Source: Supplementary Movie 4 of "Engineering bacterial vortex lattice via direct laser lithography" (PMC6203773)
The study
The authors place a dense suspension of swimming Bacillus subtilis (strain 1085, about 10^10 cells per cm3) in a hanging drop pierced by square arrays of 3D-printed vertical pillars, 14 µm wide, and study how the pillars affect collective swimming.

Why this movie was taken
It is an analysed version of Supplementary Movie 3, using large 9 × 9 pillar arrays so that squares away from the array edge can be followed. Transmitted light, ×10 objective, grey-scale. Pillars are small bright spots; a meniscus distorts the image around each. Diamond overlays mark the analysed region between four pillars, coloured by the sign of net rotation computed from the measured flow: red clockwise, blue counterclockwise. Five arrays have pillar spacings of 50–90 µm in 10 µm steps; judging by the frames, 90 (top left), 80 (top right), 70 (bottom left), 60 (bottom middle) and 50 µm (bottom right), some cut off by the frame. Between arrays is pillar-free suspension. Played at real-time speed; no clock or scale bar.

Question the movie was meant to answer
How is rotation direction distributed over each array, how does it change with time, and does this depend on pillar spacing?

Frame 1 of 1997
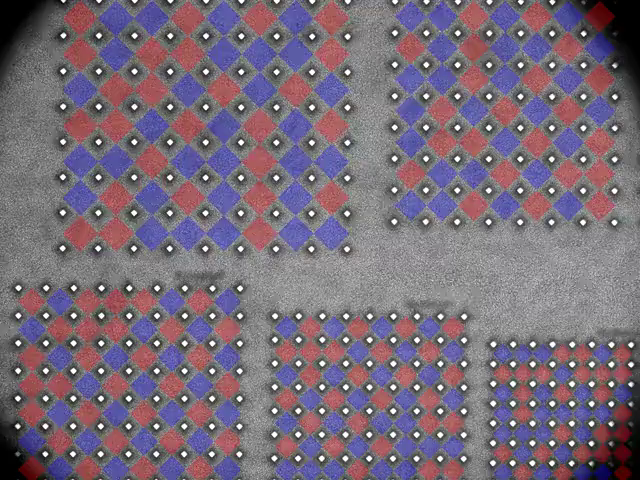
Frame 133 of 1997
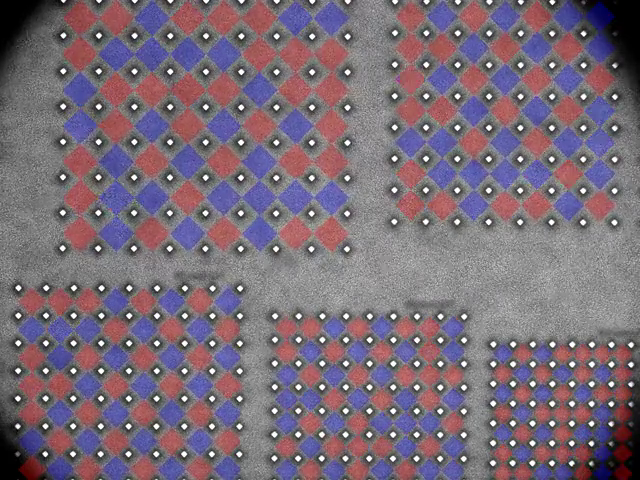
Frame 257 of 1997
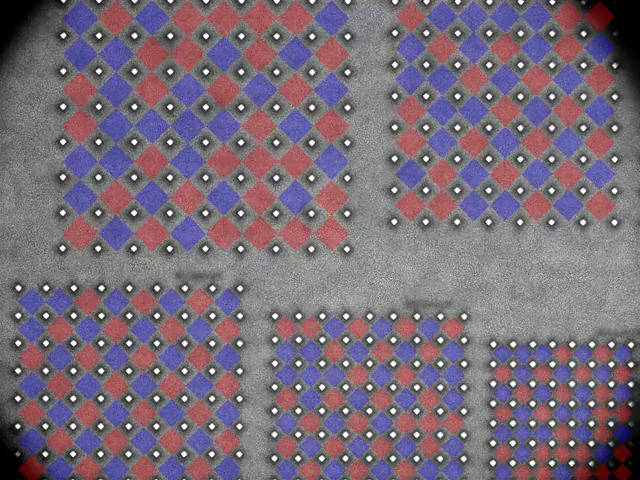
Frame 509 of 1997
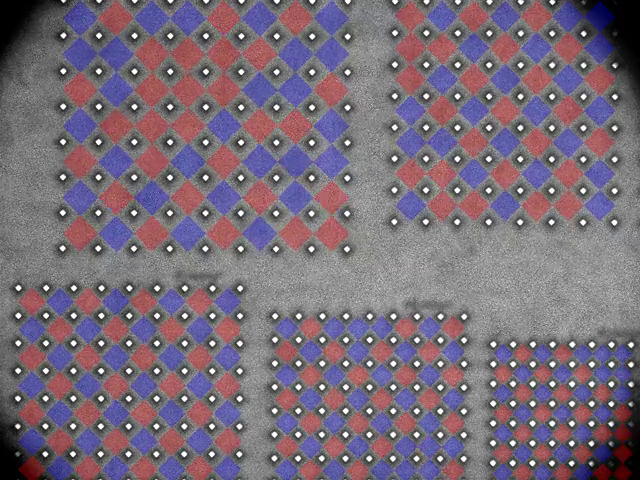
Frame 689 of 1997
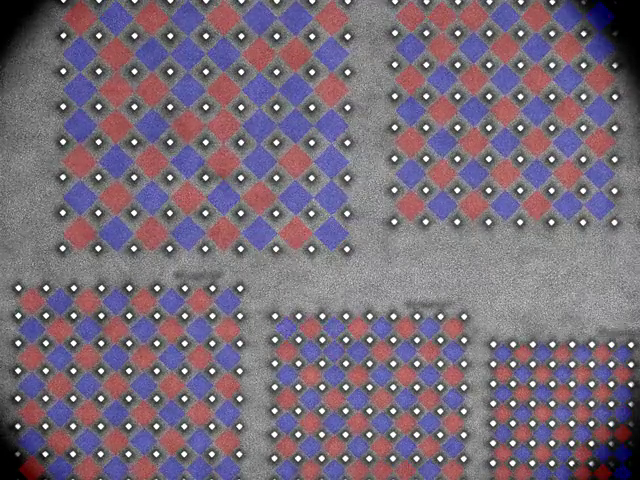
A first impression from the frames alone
Central vortices lose their alternating phase and later recover the same phase. The core already leans to one checkerboard phase at frame 1, falls out of step for much of frames 509–689, then rebuilds in the old phase, which it still holds at 1877 and 1997. The two checkerboard phases are mirror-equivalent in an ideal square array, so a true loss of memory should return either phase at random. Inference: either surviving in-step neighbours store the phase (a lower corner stayed ordered during the lapse), or a small bias in the pillars or drop selects it. One recurrence cannot separate these. The background does not predict long memory in the least ordered array.

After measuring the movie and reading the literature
Neighbouring bacterial whirlpools may reset a disordered patch
In a swarm of swimming bacteria in a pillar grid, one patch of eight whirlpools lost its alternating rotation for about five seconds and then regained the same pattern while the whirlpools around it still carried that pattern, which suggests, but does not prove, that the neighbours restored it.

The decisive experiment is missing: nobody reversed the neighbours, restarted the swimmers or rotated the chip, so the cause of the return is inferred.

Dense B. subtilis among pillars form vortices that alternate clockwise and counterclockwise like a checkerboard, with two mirror-equivalent versions. The first reader saw the core of the 90 µm array lose its version and regain the same one.

That is real. The core's phase falls from 0.93 to minima of -0.50 and is back to 0.73 or more on average after frame 715; it is complete at frames 1, 1877 and 1997. The deep lapse lasts about 4.7 s. It is a single core event. Independent optical flow on the raw movie matches 93% of overlay signs, but only for frames 1-300.

It is not a full loss of memory. Outside the core the old phase persisted throughout, and the array mean never dropped below 0.14. The lower-left block, well ordered during the core lapse, later lapsed and recovered while the core held.

Do surroundings set the outcome? In disjoint 2×4 windows of this array, 7 of 7 lapses returned, all with surroundings in the old phase, but with no flips there is no contrast. Pooling arrays and Movies 9 and 10, outcome matched the surround in 28 of 35 lapses at the trough and 27 of 35 at onset. Flips are the weak point: 6 of 8 had opposite surroundings at the trough, only 4 of 8 at onset; with small 2×2 windows at 90 µm the match is 22 of 37. A symmetric model with neighbours and memory returns to the old phase from the real lapse states in 75-99% of runs, and reverses in 84-98% when only the surroundings are flipped. Run freely it returns in only 54-59%, and a model without memory does no better than chance from the deepest states.

A uniform phase bias is not needed at 90 µm (controls). Bias is still not excluded: 5 of 6 arrays repeated their average phase in two successive recordings, and both single vortices favoured counterclockwise; carry-over could explain the first, and one array reversed.

The paper already supplies the mechanism, a single-vortex flip and return, and an average map with a checkerboard in this core. It does not report the patch event, and its 90 µm persistence depends little on neighbour number, which weighs against strong coupling. Two likely prior works were unreadable. I judge this a modest, largely expected extension: neighbours are the likeliest store, not a demonstrated one.

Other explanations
A. Fixed bias from pillars, chip or drop (about 0.15 as main cause). For: 5 of 6 arrays seen in both successive 70 µm recordings kept the same average phase, including a 6×6 that lost its order in the first and was strongly in the old phase in the second; both single-vortex arrays averaged counterclockwise (-0.59, z -4.4; -0.43, z -1.9); some small arrays prefer one phase within a recording (z up to 16 for the 3×3); at 90 µm squares with balanced neighbours favour the old phase (occupancy 0.62). Against: no uniform bias at 90 µm once history is included, with working injection controls; 1 of 6 arrays reversed (2×2, +0.42 to -0.73); the paper reports reference mean vorticity around 0. The recordings were successive, so carry-over explains agreement too. Biases below about 0.1 and site-specific biases were not tested.
B. Chance: one event, probability 1/2 if the phase were re-chosen at random (about 0.10). The free-running model (54-59%) shows returns need not be strongly favoured. Against: 7 of 7 disjoint returns at 90 µm (not fully independent).
C. Overlay error or sign flicker of weak vortices (about 0.05). Rotation strength during the lapse was not measured; overlay was verified only for frames 1-300.

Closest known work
Nearest opened: PMC6203773 (source). Same: data, neighbour coupling, favourable directions, single-vortex flip and return, average map of the dominant phase. Left as new: the timed lapse and return of one eight-vortex patch at 90 µm, and counts relating lapse outcome to surrounding phase. 
PMC11929451 (Nishiguchi 2025, passages opened): reversals in isolated wells from interacting azimuthal modes; suggests coupling wells could regularise reversals; no lattice phase. 
PMC8463610 and PMC4742889 (abstracts in search only): active vortex crystals and friction-set vortex lattices; no lapse and recovery in the abstracts. 
Not readable: Wioland 2016 (PMC4869837) and Reinken 2020 (not found), the likeliest places for prior lattice-domain dynamics.

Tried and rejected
Memoryless nearest-neighbour model: loses phase too fast. Overlapping-window counts (35 returns, 2 flips at 90 µm): replaced by disjoint windows because they repeat the same events. Strong claim that surroundings decide flips: narrowed, since only 4 of 8 flips had an opposite surround at onset. Balanced-neighbour asymmetry as proof of bias: not needed once history and farther neighbours are included. Phase agreement between arrays: uninformative, local sign convention and cut arrays. First flow check failed on indexing, redone.

